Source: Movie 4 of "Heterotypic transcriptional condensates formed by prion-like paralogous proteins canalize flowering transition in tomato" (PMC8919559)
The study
The authors examine how related tomato ALOG proteins (TMF and its family members TFAM1, 2, 3 and 11) act in the timing of flowering. They combine mutant plants with tests of how the proteins behave in tomato cells and in the test tube.

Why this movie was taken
It belongs to a set of FRAP (fluorescence recovery after photobleaching) tests, one per protein: TFAM1, TFAM2 and TFAM3. No cells are filmed. GFP-TFAM1 was made in E. coli, purified and diluted into Tris buffer containing NaCl, where it assembles into the bodies seen here. Green is GFP, so it shows where the fusion protein is; black is surrounding solution. Small areas are bleached with a laser and then followed by confocal microscopy. Single panel. Three white arrows are drawn on the frames; they probably mark the bleached spots, but no legend confirms this. Scale bar 10 µm. The frame interval, total duration and the exact protein and salt concentrations are not stated for this movie.

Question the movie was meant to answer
After GFP-TFAM1 is bleached in a small spot, does fluorescence there change over time, and if so how fast and how far?

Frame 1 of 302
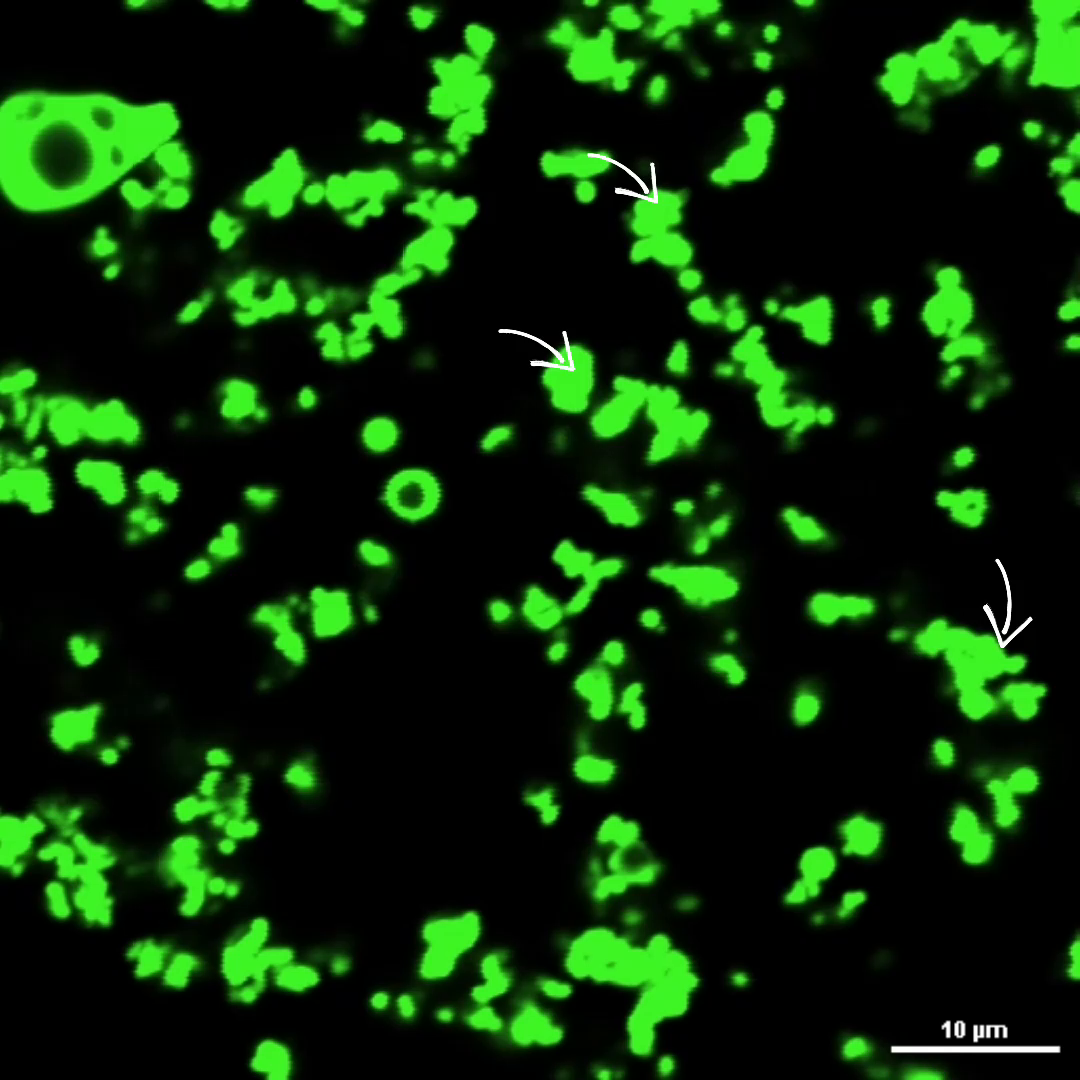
Purified GFP-TFAM1 has separated from buffer into dense, protein-rich bodies, leaving the surrounding solution almost dark. TFAM1 is an ALOG transcription factor. In other work on its relative TMF, disordered regions drive condensation, and those condensates help repress the floral identity gene *ANANTHA*, holding off premature flowering. Here there is no DNA, partner protein or cell machinery, so assembly must come from TFAM1 fusion molecules attracting one another under these salt conditions.

The bodies are mostly micron-scale, lumpy chains and clusters in which the outlines of joined units remain visible. Freely flowing droplets would normally fuse and round up, so these have probably stuck together with slow or arrested relaxation, as in a viscous or gel-like material; recent contact between liquid droplets is an alternative that a single frame cannot exclude. A few bodies are round, one forms a ring in section, and a large one encloses several protein-poor cavities.

FRAP will test whether molecules inside exchange: mobile TFAM1 would refill a bleached spot from the unbleached remainder or from solution, while locked molecules would leave it dark. The three arrowed bodies still fluoresce without a dark spot, so this appears to be the pre-bleach state, although near-saturated signal could hide modest internal differences.

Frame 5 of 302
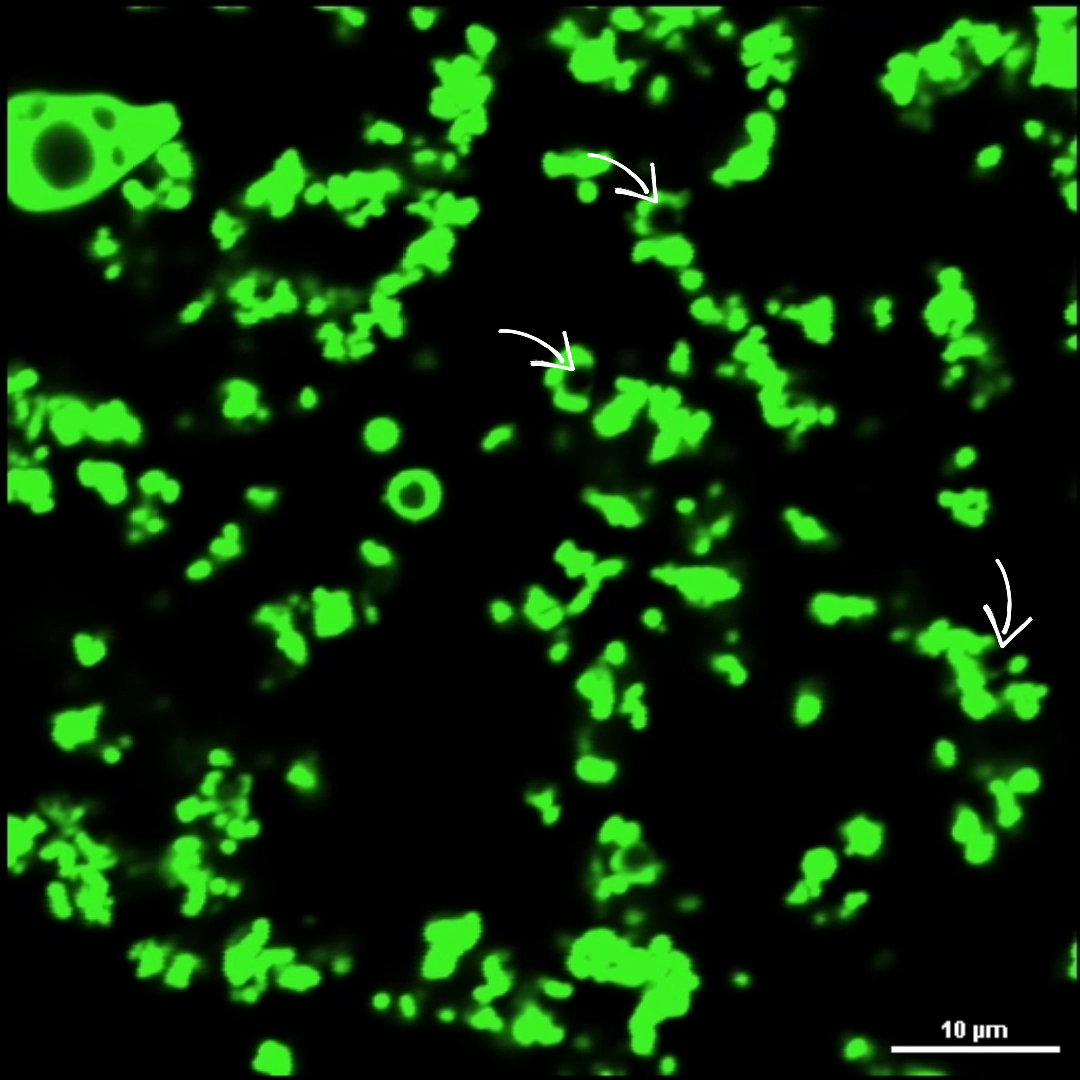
The laser has destroyed the GFP chromophores in a spot roughly 2 µm wide in each of the three arrowed bodies, confirming that the arrows mark the FRAP sites. The TFAM1 fusion protein is probably still there, only dark. The loss is complete by the second frame, leaving a hole or a bite out of each body while the unbleached remainder stays bright and keeps its outline.

Over the next three frames the spots stay dark with well-defined borders, apart from a faint signal at the outer rim of the middle body. Fast-mixing molecules would already have blurred those borders, so exchange is slow on this scale, consistent with the viscous or gel-like state suggested earlier. With no stated frame interval, no rate follows, and slow recovery remains possible.

Elsewhere, a lumpy cluster appears near the upper edge by the fourth frame. It probably drifted into the focal plane ready-made, since condensation in place would be expected to grow gradually.

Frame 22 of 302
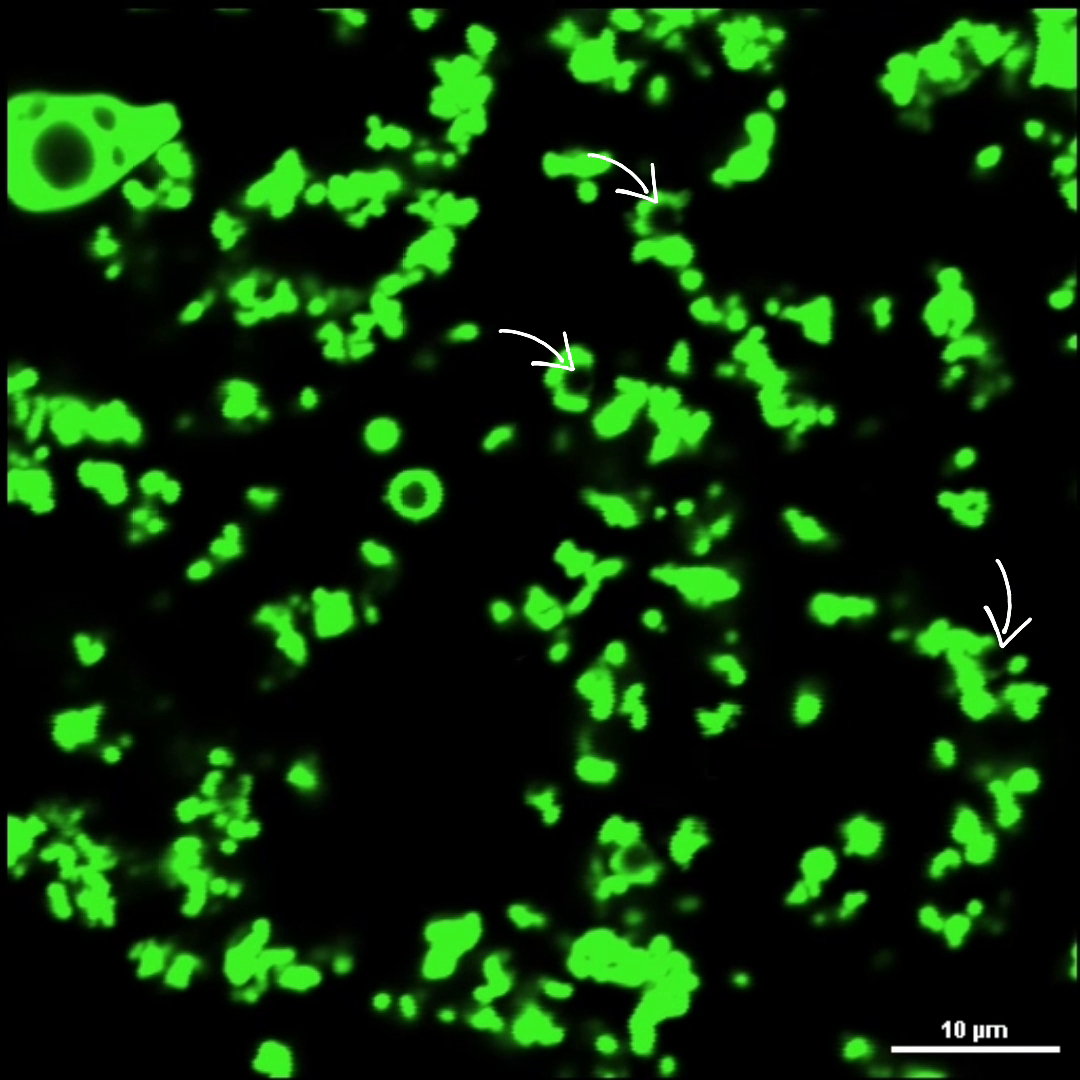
A little GFP-TFAM1 fluorescence is returning to the bleached spots, too faintly to see easily. All three still look dark, but by frame 22 each has regained about 3 to 6% of the displayed brightness it lost, while protein-poor cavities in unbleached bodies do not brighten. The bodies hold shape and position, so movement or a focus change is an unlikely cause. The middle body's faint rim brightens only slightly, along with the spot beside it. Most bleached molecules have therefore not been replaced, which suits a gel-like or very viscous interior with a small mobile fraction, although reversal of some GFP bleaching could also contribute.

The main visible change is the arrival of whole assemblies. A lumpy cluster appears at the lower right by frame 11 and differs in outline in later frames, probably tumbling or being replaced by other clusters. By frame 22, several more bodies lie in previously empty buffer, some with jagged edges suggesting movement during the scan. Their sudden, full-sized appearance supports settling or drift rather than new condensation. Most older bodies stay put, probably stuck to the glass, and neighbouring lumps do not visibly round up together.

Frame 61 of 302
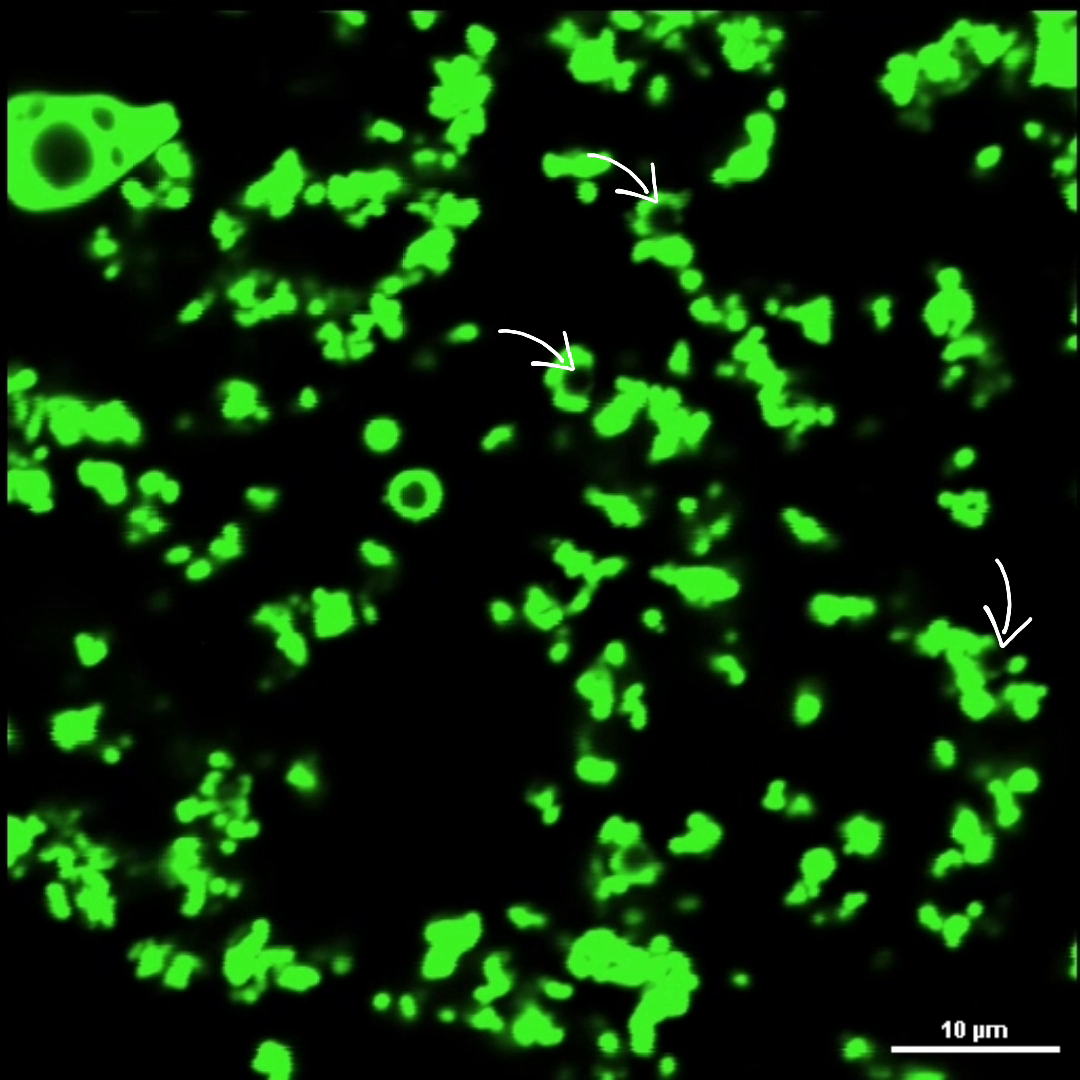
GFP-TFAM1 fluorescence keeps creeping back into the bleached regions. They still look dark to the eye, yet by frame 61 they have regained about 5 to 8% of the displayed loss, and the middle body's thin rim has brightened slightly with its spot. The gain appears at the centre of each spot about as much as at its edge. It therefore does not look like a front spreading inward; molecules may enter from above, below or solution, or some GFP may recover on its own. Bright protein lies directly beside each spot, so supply is not the obstacle, and most molecules are probably held by long-lived contacts in a gel-like or solid-like network.

Whole assemblies are still mobile until they attach. The jagged body in the lower centre at frame 22 has shifted slightly and smoothed by frame 24, then holds its shape, as if captured by the glass. A nearby two-part body drifts through frames 24 to 26 and is only a faint blur at 28. Another cluster is sharp at frames 35 and 36 and blurred again by 38, as expected if it dips in and out of the focal plane. A two-lobed pair settles between frames 44 and 47 and stays. Its lobes remain distinct through frame 61, so contact has not led to visible coalescence, which also fits arrested flow.

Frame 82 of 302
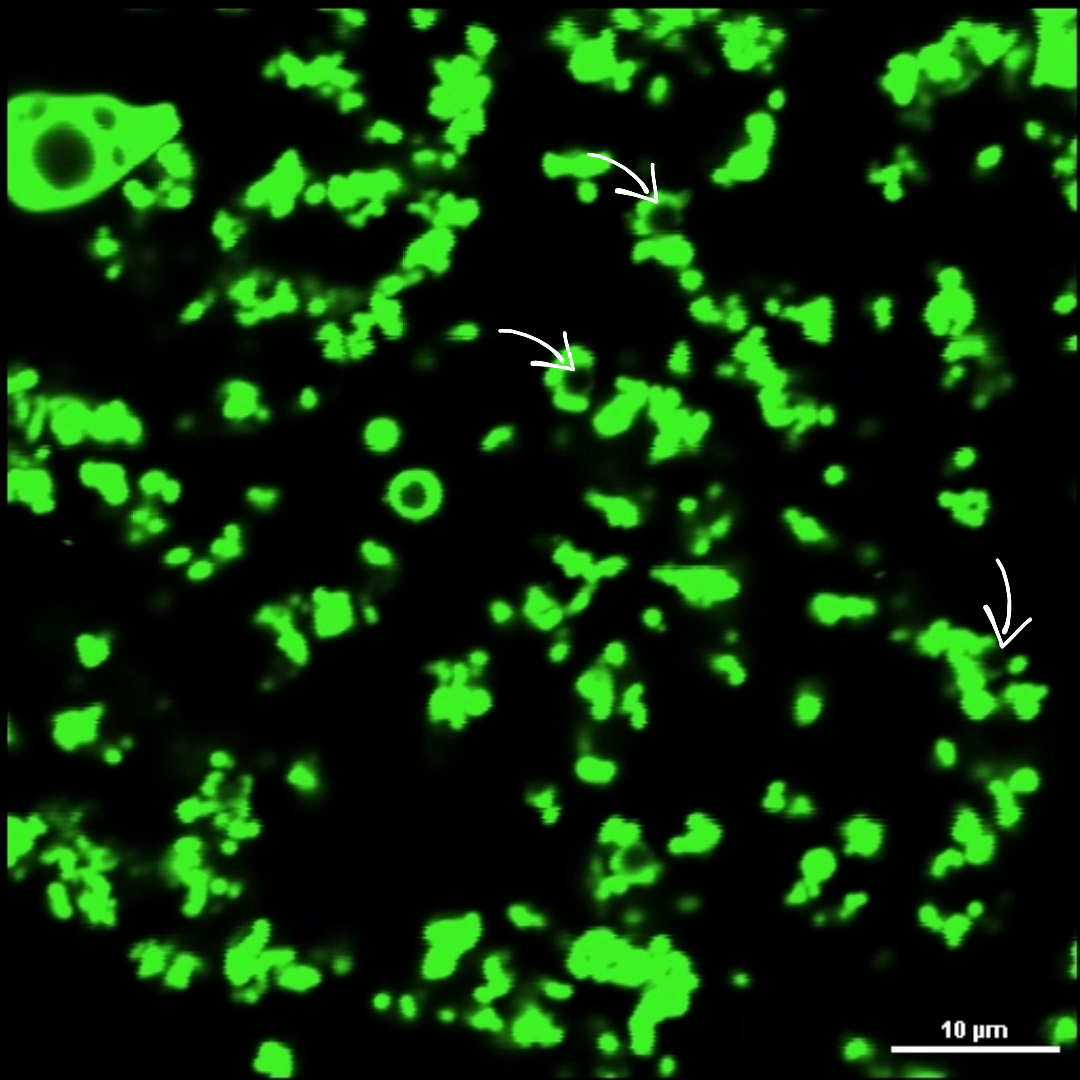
The bleached TFAM1 regions brighten a little further but stay far below their surroundings: by frame 82 the lower two sites have regained about 7% of their displayed loss. The uppermost site jumps to about 12%, with a step near frames 68 to 71. A diffuse haze rises over that whole body and beyond its edge at the same time, so the step is probably out-of-focus protein rather than exchange. The slow gain at the other two suggests a small mobile fraction within a mostly locked, gel-like or solid-like interior.

The more obvious change is the supply of ready-made assemblies from the buffer. A knobbly cluster lies near the upper edge by frame 71 and stays, and another settles at the upper right between frames 74 and 77. A small body near the centre arrives at frame 77 and is still shifting at 82. In the empty central area, a faint haze at frame 79 gives way to a large, lobed cluster at frame 80. That order fits a body sinking into the focal plane, first blurred and then sharp, and supports settling over condensation in place. The cluster arrives already lobed, so its units probably stuck together in suspension without rounding up.

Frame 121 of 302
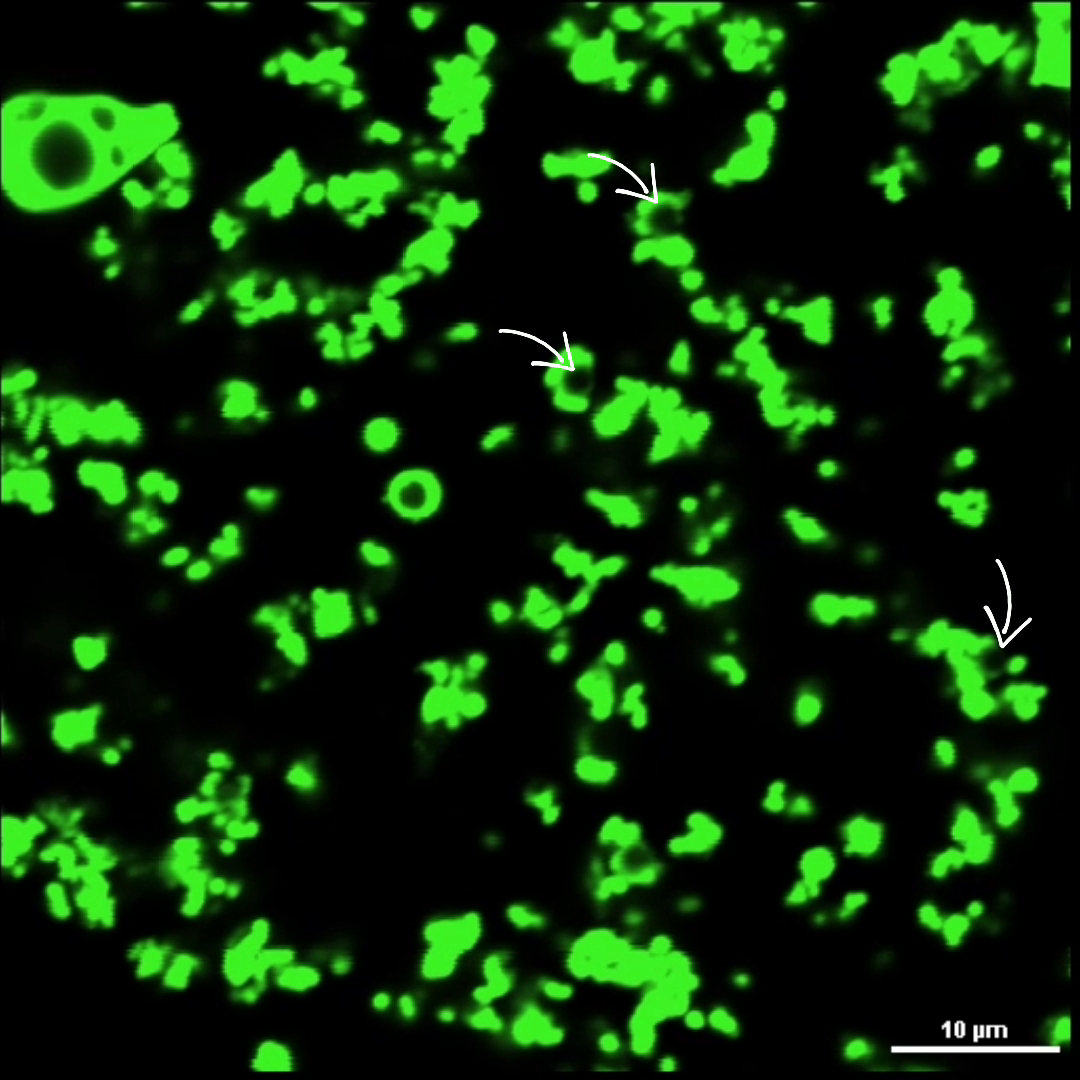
GFP-TFAM1 refills the bleached regions more slowly now: between frames 82 and 121 the two lower sites gain only about one more percent, reaching about 8% of their displayed loss, and to the eye all three remain dark. Unbleached bodies dim by only about 1%, so imaging-induced fading hides little, although near-saturated signal limits that check. The slowing suggests that a small, exchangeable share is being used up while most molecules stay held in a long-lived network.

The assemblies' shapes tell the same story on a larger scale. The ring keeps its hole, the large body keeps its cavities, and touching lumps keep their notches, with no visible rounding or coalescence. The lobed cluster that arrived at frame 80 changes outline slightly by frame 89, with a faint tail beneath it, then stays in place. It probably tilted or settled as it attached, since its lobes remain distinct. Arrivals have slowed: a pair of small bodies attaches beside the large lower cluster by frame 85, more material joins the lower-left cluster at frame 100, and little else lands by frame 121. Fewer suspended assemblies are probably reaching this plane.

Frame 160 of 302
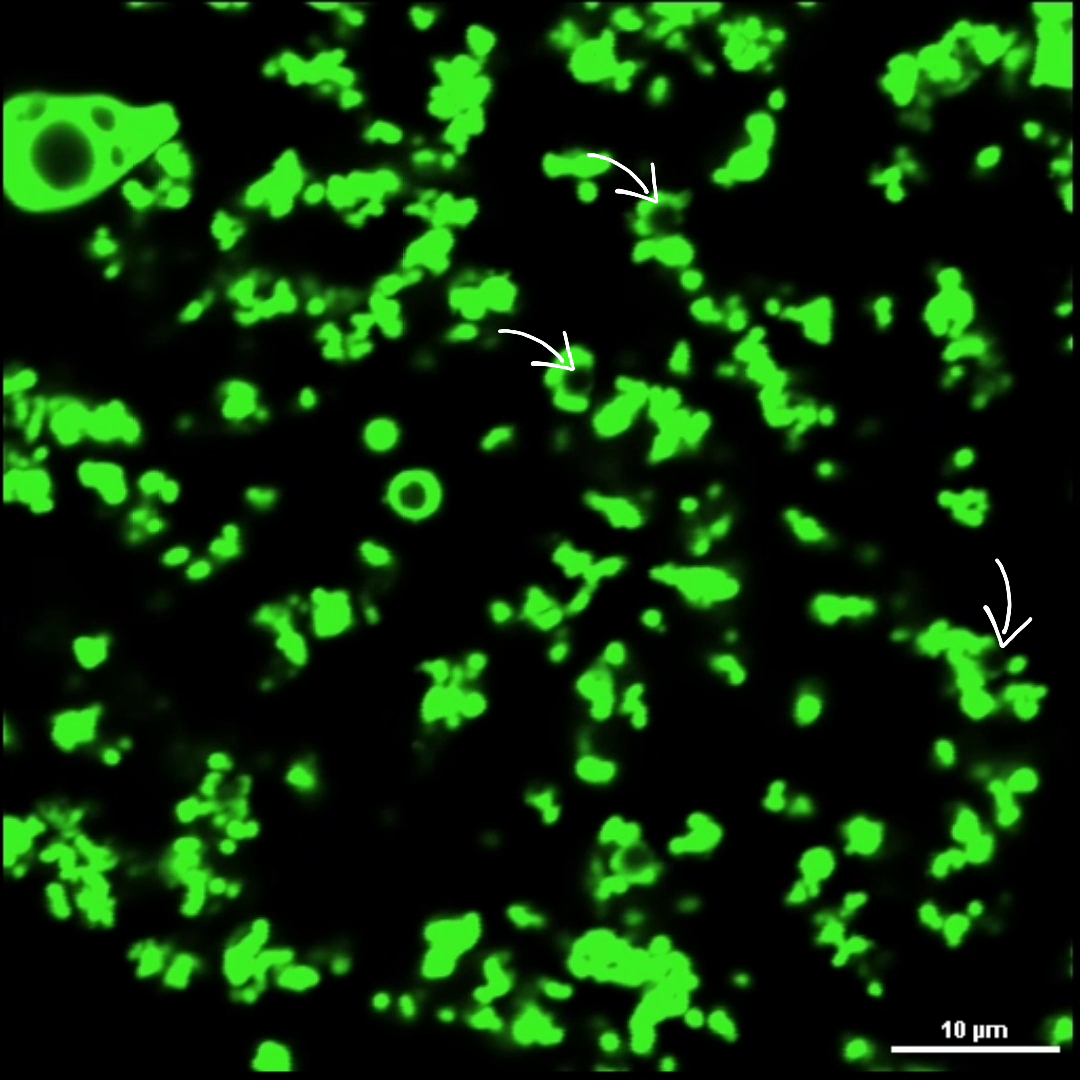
Most GFP-TFAM1 molecules remain locked in place: over these 39 frames the bleached spots gain less than 1% of their displayed loss, reaching 8 to 9% at the two lower sites, and still look dark. Bright protein beside them and newly delivered assemblies show that unbleached TFAM1 is available, yet little of it enters. This still favours a gel-like or solid-like network with a small, slowly exchanging fraction.

Suspended assemblies are not yet exhausted, so the slowdown suggested at frame 121 was probably only a lull. A cluster appears beside the two left-hand FRAP sites at frame 131, partly hazy, then changes outline and sharpens by frame 141 and stays, as expected if it settled, tilted and stuck. Another knobbly cluster joins the lower right between about frames 139 and 145. By contrast, a small body near the centre wanders and turns through frames 146 to 153 and is gone at 154, so it probably drifted through without attaching. The new clusters keep their lobes and do not visibly coalesce with their neighbours.

